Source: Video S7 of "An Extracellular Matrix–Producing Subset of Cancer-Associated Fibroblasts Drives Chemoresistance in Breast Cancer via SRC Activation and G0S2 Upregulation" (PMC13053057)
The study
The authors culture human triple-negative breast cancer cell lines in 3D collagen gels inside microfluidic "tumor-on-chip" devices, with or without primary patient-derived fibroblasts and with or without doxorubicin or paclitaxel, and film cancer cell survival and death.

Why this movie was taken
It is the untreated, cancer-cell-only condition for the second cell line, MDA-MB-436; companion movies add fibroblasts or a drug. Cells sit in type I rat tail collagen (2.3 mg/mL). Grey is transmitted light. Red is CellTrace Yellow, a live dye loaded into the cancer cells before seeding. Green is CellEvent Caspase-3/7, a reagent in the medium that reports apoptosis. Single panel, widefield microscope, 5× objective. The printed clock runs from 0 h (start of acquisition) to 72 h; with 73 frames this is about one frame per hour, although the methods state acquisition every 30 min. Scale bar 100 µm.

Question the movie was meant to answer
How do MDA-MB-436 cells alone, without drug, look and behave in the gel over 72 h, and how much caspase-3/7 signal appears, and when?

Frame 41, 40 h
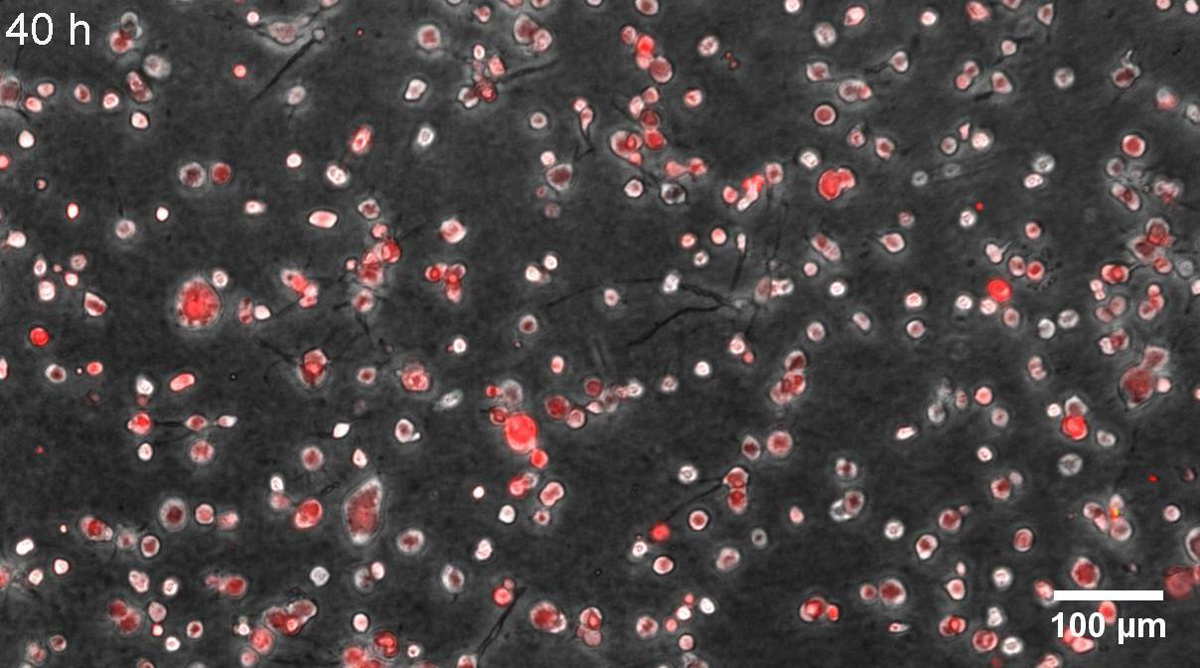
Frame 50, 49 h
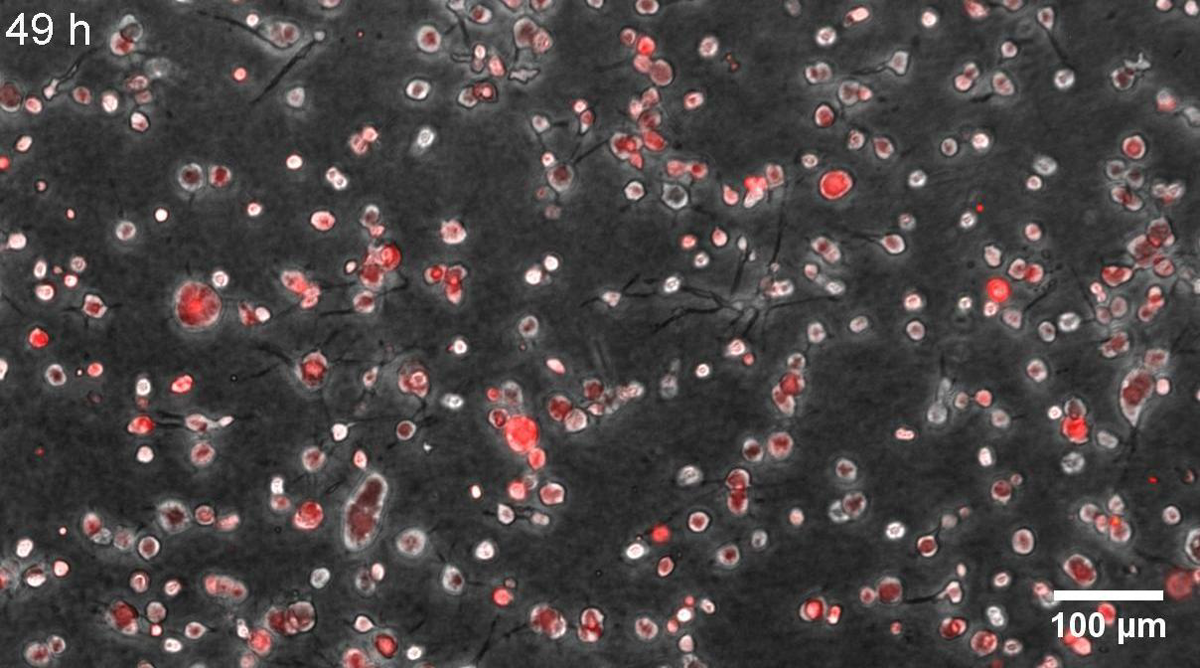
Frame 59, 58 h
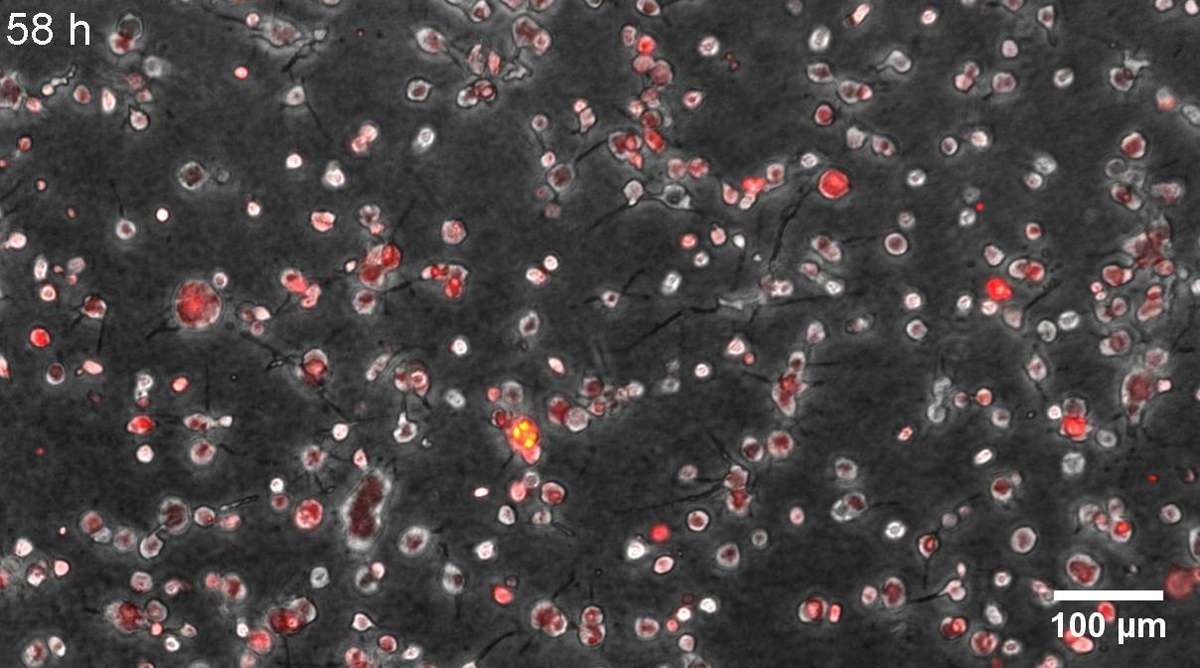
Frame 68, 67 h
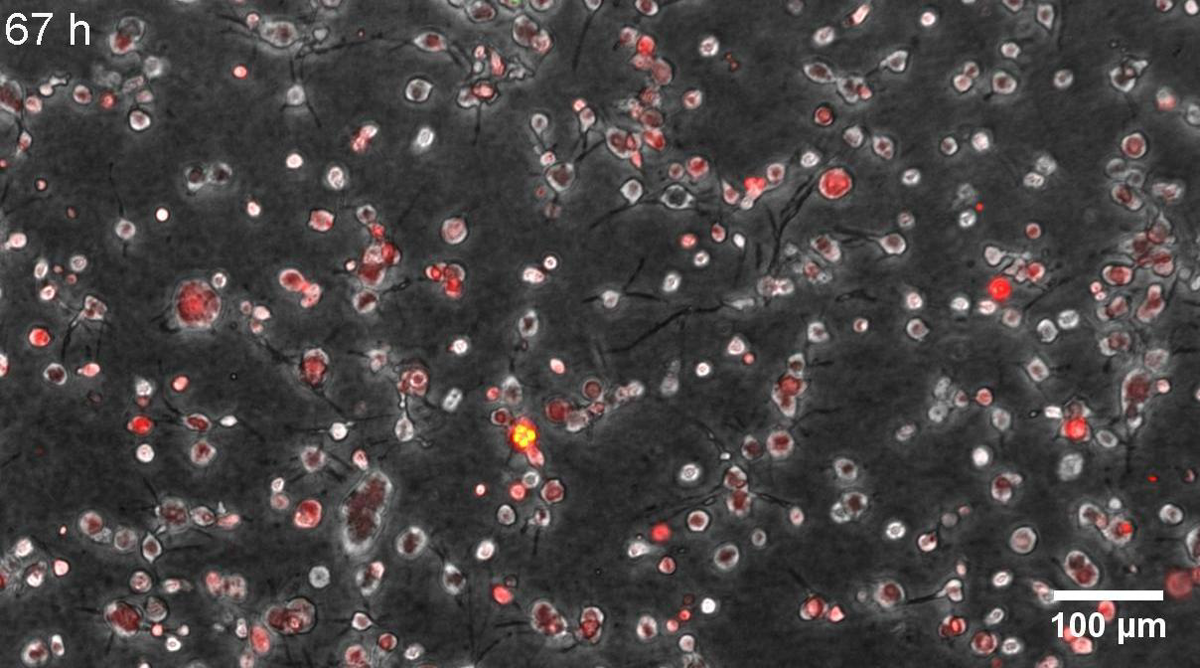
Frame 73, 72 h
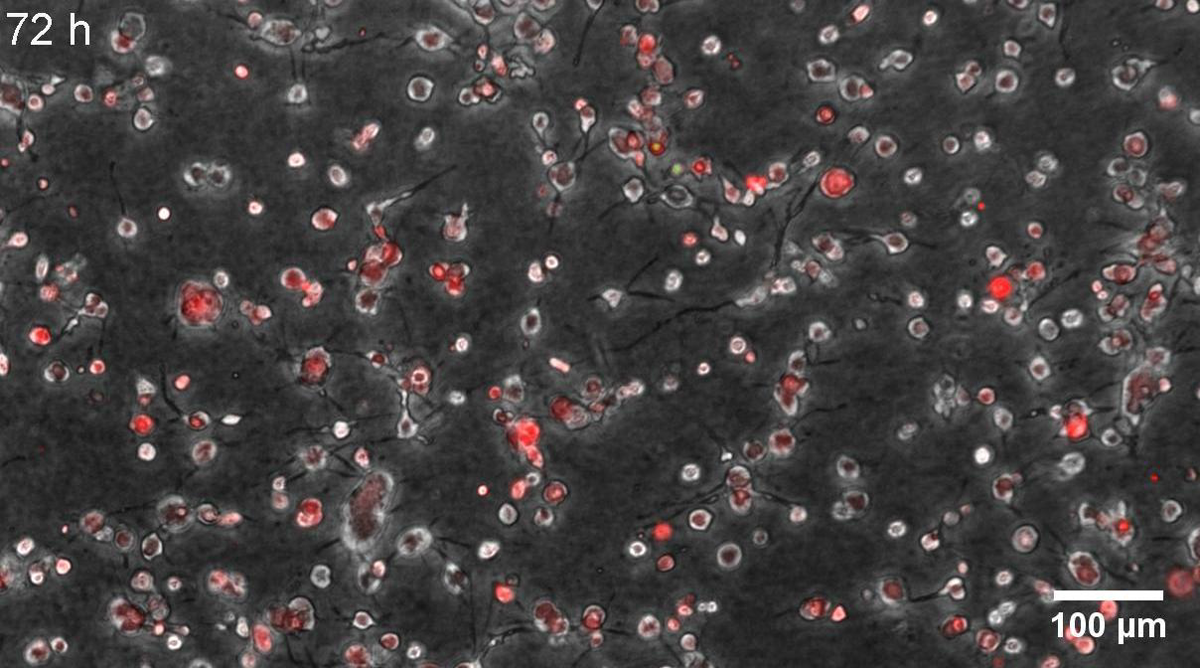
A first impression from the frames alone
Giant-cell apoptosis shows several caspase-positive foci for about 13 h, then loses the signal within one hour. Seen: signal begins around 54 h, splits into three or four foci, draws into a tight lobed cluster by 67 h and is absent at 68 h, while much of the CellTrace-labelled body remains. Established: cleaved CellEvent binds DNA, and secondary necrosis can release soluble contents. Inference: the foci may be separate nuclei of a multinucleate cell dying together, or fragments of one large nucleus. The abrupt end suggests rupture, with protein-bound dye trapped and reporter or DNA lost. Most other signals in the movie are far shorter, so large cells may take longer to rupture.

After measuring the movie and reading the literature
Large dying cell abruptly loses its caspase signal
One unusually large breast cancer cell glowed with the cell-death reporter in several spots for about 14 hours and then lost all visible glow between two hourly pictures while keeping most of its red dye; leakage of the dead cell is the likely but untested cause, and this abrupt ending was uncommon but not limited to large cells.

No membrane-integrity, membrane or nuclear marker was filmed, so rupture and nuclear number remain untested. What is seen is one object. In untreated MDA-MB-436 cells, a red giant about 32 µm across rounds up at 52 h and two hours later begins to glow with the caspase reporter, in separate spots from the start. The signal climbs for about five hours, holds to 67 h, and falls from 55,496 units to zero at 68 h. Red falls by 14% at that step. Another green signal persists across the same frames and field sharpness is ordinary, so a channel dropout is rejected. The observation stands, with two corrections: the foci gather mainly at 58-59 h, and their plateau number is unsafe because of saturation. One measurement goes against a clean reading: the local grey change at the loss is the largest of the steps printed and neighbours also shift, so a small local disturbance is possible.

How common is it? Under one fixed rule, 5 of 40 sustained events across five movies end in a step: 1 of 2 here, 2 of 9 in S11, 2 of 6 in S8, 0 of 14 in S9 and 0 of 9 in S1. On viewing, I keep three: this giant, a large S11 cell that collapses over two frames, and an ordinary-sized S8 cell that holds for 15 frames, then drops to 17% and a small residue. Abrupt loss is therefore real but uncommon among sustained events.

The best explanation is apoptosis ending in late membrane failure, about 70%: protein-bound CellTrace mostly stays while reporter or labelled DNA goes. Single-frame green flashes leaving pale ghosts in S11 fit rapid lysis. The cause is inferred.

The idea that large cells take longer to rupture is not supported. The S8 cell lasts as long; a small object here is green for about 26 frames; a giant-looking S11 cell lasted two. Red size before onset did not predict longer signal in any movie, and in S11 the trend was reversed (uncorrected p = 0.027), though size was measured roughly.

The foci may be nuclei, lobes, fragments or small cells. MDA-MB-436 has few multinucleated cells at baseline.

The source paper plots death counts and survival, not reporter loss. The nearest opened paper describes sudden caspase-probe release with red retained and calls it secondary necrosis, usually within 45 min to 3 h. What is left as new is one large untreated cell with several foci and a delay of about 14 h.

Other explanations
1. Aggregate of several small cells dying together (20%). For: lobed green, bright grey patches in frames 1-20, touching neighbours. Against: smooth outline by 30-52 h, joint rounding, and loss of all foci in the same frame. Untested: no membrane marker.
2. Fragmentation of one nucleus (30%, foci only). For: usual apoptotic morphology; an S11 cell goes from many green patches to few. Against: foci separate at first faint signal.
3. Local z shift or movement out of plane (10%). For: widefield, blurrier body, largest local grey change, neighbours also shift. Against: red core still bright (168.9 -> 149.8), red centroid within about 4 px, and saturated green goes to zero for all five remaining frames; no field-wide change.
4. Bleaching or display threshold (5%). Against: ten-frame plateau, then a step; other cells stay green longer. Threshold can hide only a faint remainder.
5. DNA or reporter degradation without rupture (8%). For: green can end without disappearance of the body; no integrity dye. Against: simultaneous red drop.
6. Splice or dropped channel (<2%): normal frame differences; other green present at frame 69.
7. Clearance by a neighbour (3%): red body stays in place.

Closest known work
Nearest: PMC5253725 (opened). A soluble DEVD caspase probe is suddenly released after cleavage in some cells while insoluble mitochondrial red stays; the authors call it secondary necrosis, usually 45 min-3 h after activation; doxorubicin cells were not necrotic after 8-10 h. Same: sudden loss of caspase signal, red retained. Left as new: a single large untreated MDA-MB-436 object, with CellEvent rather than a genetic probe, several foci, and about 14 h before loss.
PMC8720079 (opened): GSDME accelerates permeabilisation after apoptosis; large dextran loss only in SYTOX Blue positive cells. L929 cells.
PMC12697764 (opened): secondary necrosis can be independent of GSDME.
PMC8034728 (opened): same chip, dyes and STAMP scoring of the start of green; passages read do not treat its loss.
PMC13664323 (opened): multinucleated MDA-MB-436 cells are few at baseline, about 60% with 10-20 nM Taxol; no caspase dynamics.
Search only, not opened: PMC5216131, PMC5923373 and PMC5343895.

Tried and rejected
- Size sets duration: not supported, and opposite in S11. Largest S11 event, a cell of giant appearance, was green for 2 frames.
- Step loss as the usual ending: rejected, 35 of 40 sustained events do not show it. An earlier, different rule (last frame above half of peak) gave 8 of 43 in four movies.
- Two automatic step-loss hits set aside: S11 (870,550), field-wide green shift at frame 64; S8 (627,255), faint and small.
- S9 large body with a long orange signal is no clean match: doxorubicin fluorescence may contribute (inference).
- 'Most other signals are far shorter' holds for many events in the main movie, but others last 27 and 11 frames.
- Splice, channel dropout, bleaching and field-wide focus change: rejected; local z shift not fully excluded.
- Searches for reporter loss after permeabilisation and for synchronous nuclear death gave no close match in checks.

